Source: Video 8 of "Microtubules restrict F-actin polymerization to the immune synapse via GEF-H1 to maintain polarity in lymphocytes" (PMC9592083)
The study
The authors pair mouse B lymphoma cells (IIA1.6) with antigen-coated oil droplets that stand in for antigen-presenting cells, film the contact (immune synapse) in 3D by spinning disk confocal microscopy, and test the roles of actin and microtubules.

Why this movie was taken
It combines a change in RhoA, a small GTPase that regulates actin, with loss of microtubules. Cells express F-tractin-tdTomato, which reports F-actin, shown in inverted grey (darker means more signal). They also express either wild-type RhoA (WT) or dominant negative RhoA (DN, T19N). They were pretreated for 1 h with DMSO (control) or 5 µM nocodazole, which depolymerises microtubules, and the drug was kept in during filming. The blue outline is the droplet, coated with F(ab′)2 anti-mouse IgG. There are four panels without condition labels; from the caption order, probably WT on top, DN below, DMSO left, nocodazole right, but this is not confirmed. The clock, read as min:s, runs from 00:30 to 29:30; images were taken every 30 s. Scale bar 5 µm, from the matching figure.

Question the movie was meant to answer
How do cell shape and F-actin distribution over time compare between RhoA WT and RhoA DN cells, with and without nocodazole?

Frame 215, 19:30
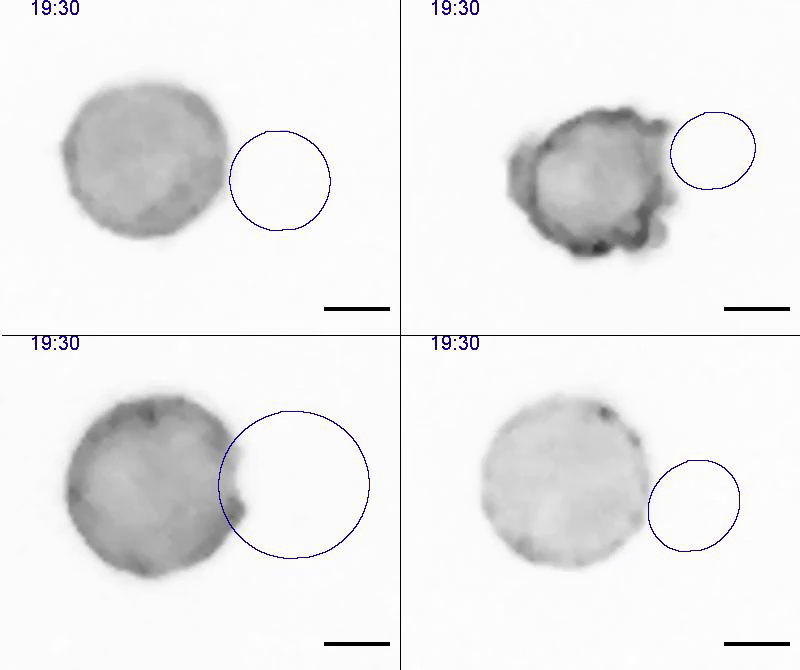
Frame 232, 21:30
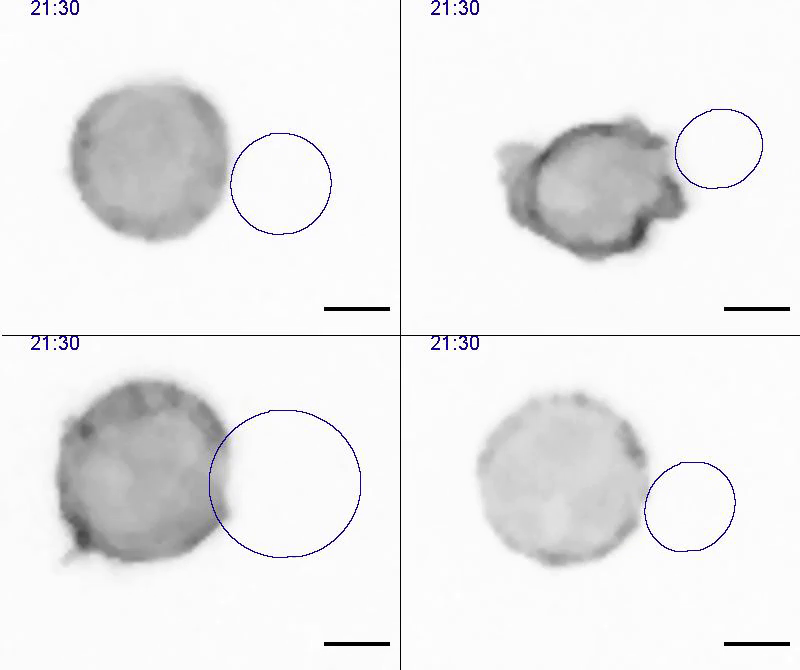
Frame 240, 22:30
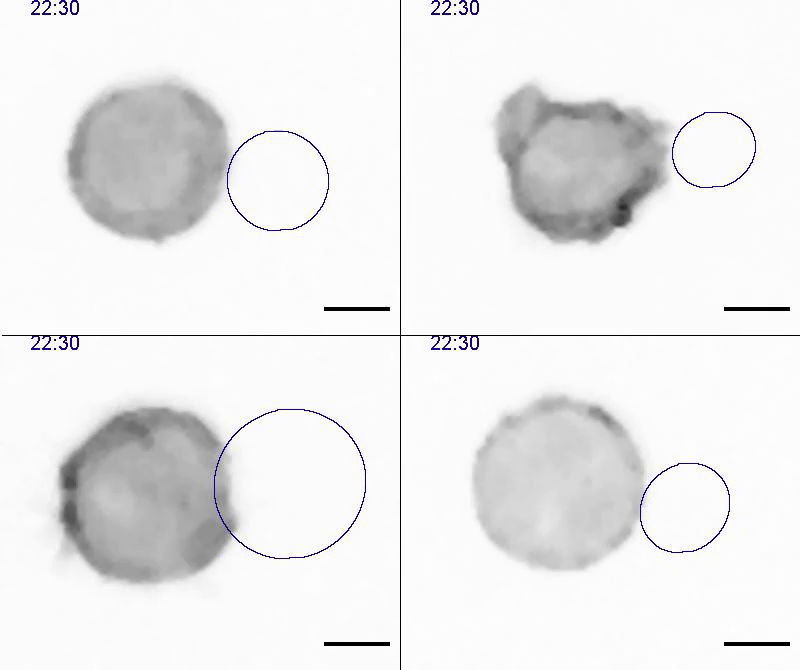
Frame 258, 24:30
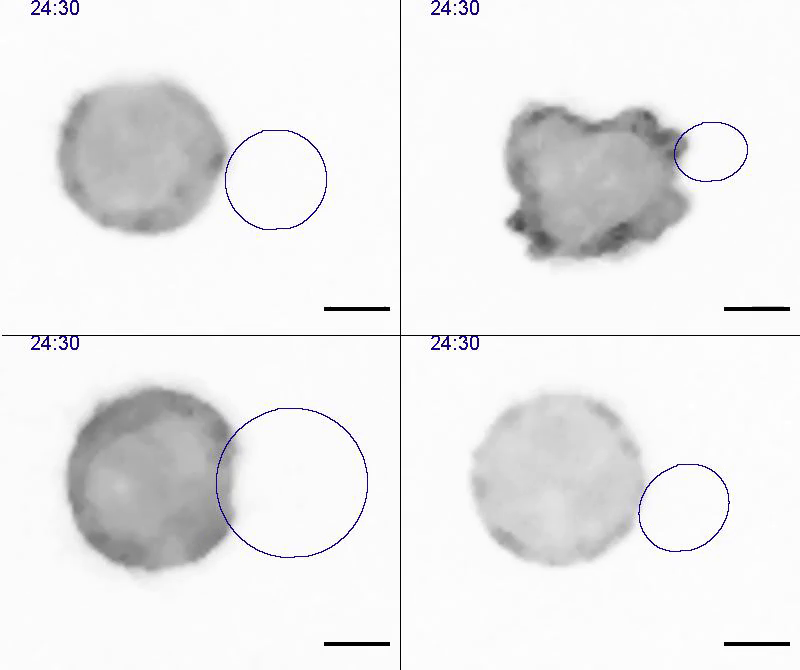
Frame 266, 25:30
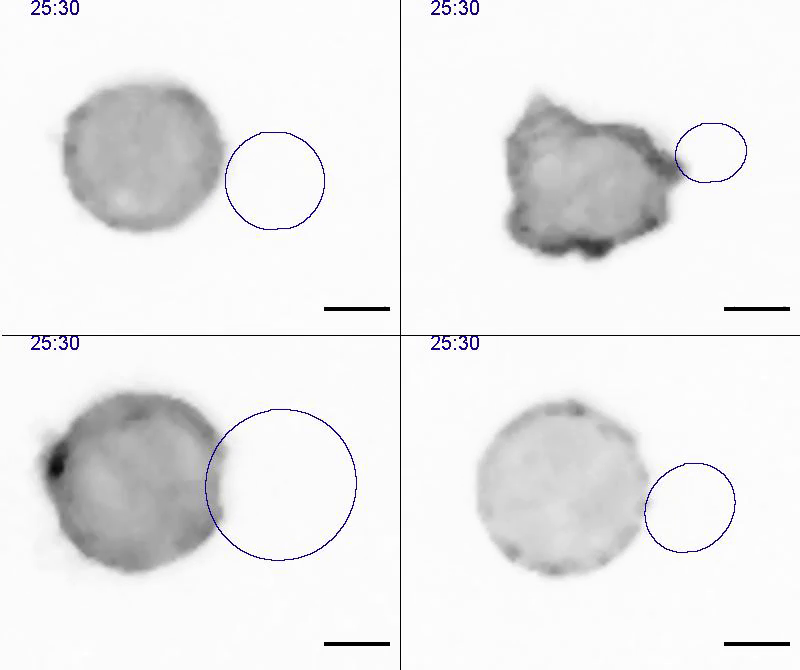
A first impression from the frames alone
One slow lobe outlasts the fast blebs and seems to travel around the cell before joining the body. Seen: most blebs in this cell inflate, fill with F-actin and close in 30-90 s. A pale far-side lobe instead persists from about 18:00. It flattens to a cap at 19:30, lengthens at 21:00-21:30, lies further round the periphery at 22:00-22:30, broadens at 23:30-24:00 and is part of the cell outline by 24:30-25:00, when the F-actin wall at its base has gone. Known: circus blebs travel along weakly attached cortex in other cells. Inference: one cell may run two bleb fates, fast closure where myosin is recruited and slow lateral travel with cortex replacement where it is not. Continuity at 30 s sampling is not certain.

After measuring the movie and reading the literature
A bulge that turns with the cell
In one B cell without microtubules, a pale bulge that seems to travel around the surface is better explained as a long-lived bulging site that turns roughly together with the cell's interior, first one way and then back.

The test that would settle this, a nuclear stain with F-actin in 3D at 1-2 s, cannot be run on this movie. What follows rests on one cell and a projected F-actin image.

Without microtubules, RhoA becomes overactive in these B cells and their surface bulges and retracts. The first reader saw one pale lobe outlive the others, travel around the cell and join the body, and proposed a circus bleb, a bulge creeping sideways along loosely attached cortex.

The long-lived bulge is real. Most protrusions in this cell last about a minute, a few last 13-15 timepoints, and one far-side ridge is connected through 59 of 60. The three other panels of the movie have nothing beyond 15. The bulge is not quite as described. The site was already bulging before 18:00, nearly flattened at 20:30, then a second pale bulge grew on the old cap. It swings from about 72 deg at 8:00 to 168 at 21:00 and back to 114 by 24:00, rather than going round the cell.

The first reader named a refutation: the nucleus turning by the same angle. Up to 24:00 the pale interior does so in net terms: 92-98 deg against 94 for the lobe on the way out, 50-58 against 48 on the way back. Several measurements weaken this. Step by step, agreement is strong with the outer texture but weak with the innermost (r = 0.83 and 0.29); the innermost texture fails after 24:00; the lobe's offset from the pale nuclear spot ranges over some 70 deg; and control cells show interior swings of similar size, so part may be tracking error. I favour a bulging site carried by a turning cell body, at about 65%; some slip past the nucleus remains possible.

The final event is partly confirmed. At 24:30 the inner F-actin wall is missing and the peak is about 2 um further out. By 26:00 a weaker inner band is present. Whether cortex was replaced or the nucleus entered the lobe is untested, and so is the two-fate mechanism, since no myosin or ezrin was imaged.

The paper reports blebbing and nuclear deformation after nocodazole, and nuclear rotation without it; the passages and figures examined do not follow individual blebs. Long-lived blebs beside short-lived ones are known. RhoA CA cells carry persistent protrusions of another shape; the Video 6 nocodazole cell does not. What is left is a modest single-cell observation.

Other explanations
1. Circus bleb travelling laterally along weakly attached cortex (about 15%). For: smooth path, pale lobe, and some slip relative to the interior is allowed by the offset range of -60 to +14 deg. Against: net interior turning matches the lobe in both directions until 24:00; about 96 deg over 13 min is slow.

2. Unrelated blebs succeeding one another with no fixed site (about 15%). For: near-flattening at 20:30, second pale bulge at 21:00, jump at 22:00. Against: connected ridge over 59 of 60 timepoints and similar net turning of the interior.

3. Projection or trap effect (about 5%). For: 2D view, trapped cell. Against: the lobe moves by tens of degrees both ways while trap and droplet stay nearly fixed.

4. Two bleb fates set by local myosin recruitment (first reader): unequal lifetimes are seen; cause untested, since no myosin, ezrin or membrane marker was filmed.

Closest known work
Nearest opened: PMC9592083 (source, opened by passages). Same cell and drug; reports blebbing and nuclear deformation after nocodazole, and nuclear reorientation without it. Left as new: a recurrent bulging site that turns roughly with the interior, in 1 cell.
PMC2808253 (opened by passages): nocodazole-treated T cells bleb through RhoA/ROCK. Differs: migrating T cells; no lobe turning with the nucleus in the passages read.
PMC4522647 (opened by passages): one very large persistent leader bleb in confined melanoma cells, generally excluding the nucleus. Same: one bleb outlasting others. Differs: confinement, migration, size.
PMC9337749 (review, opened by passages): non-retracting stable blebs as against cyclic blebs, so unequal bleb fates are known. The word 'circus' returned no passage.
Not opened, search openings only: PMC4328143 (stable-bleb cells); PMC12699424 (new cortex forms under a bleb while the old one is degraded, resembling 24:00-24:30); PMC8863768 (B cell nuclear groove reorients to the synapse).
The circus-movement searches returned no direct circus-bleb paper, so that comparison rests on general knowledge.

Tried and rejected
Circus bleb as the main account: disfavoured, not excluded, because net interior turning matches the lobe until 24:00. Single unbroken bleb from 18:00: disfavoured because the site bulges earlier and nearly flattens at 20:30. Permanent fusion at 24:30: weakened by the inner band from 26:00. High-pass texture tracking disagreed after 24:30. Lower-sector blebs do not follow the rotation; most are too short-lived to test it. Correction: my first draft counted the 60 deg direct matches against co-rotation, but 60 deg was the limit of that search. Two scripts failed on memory.

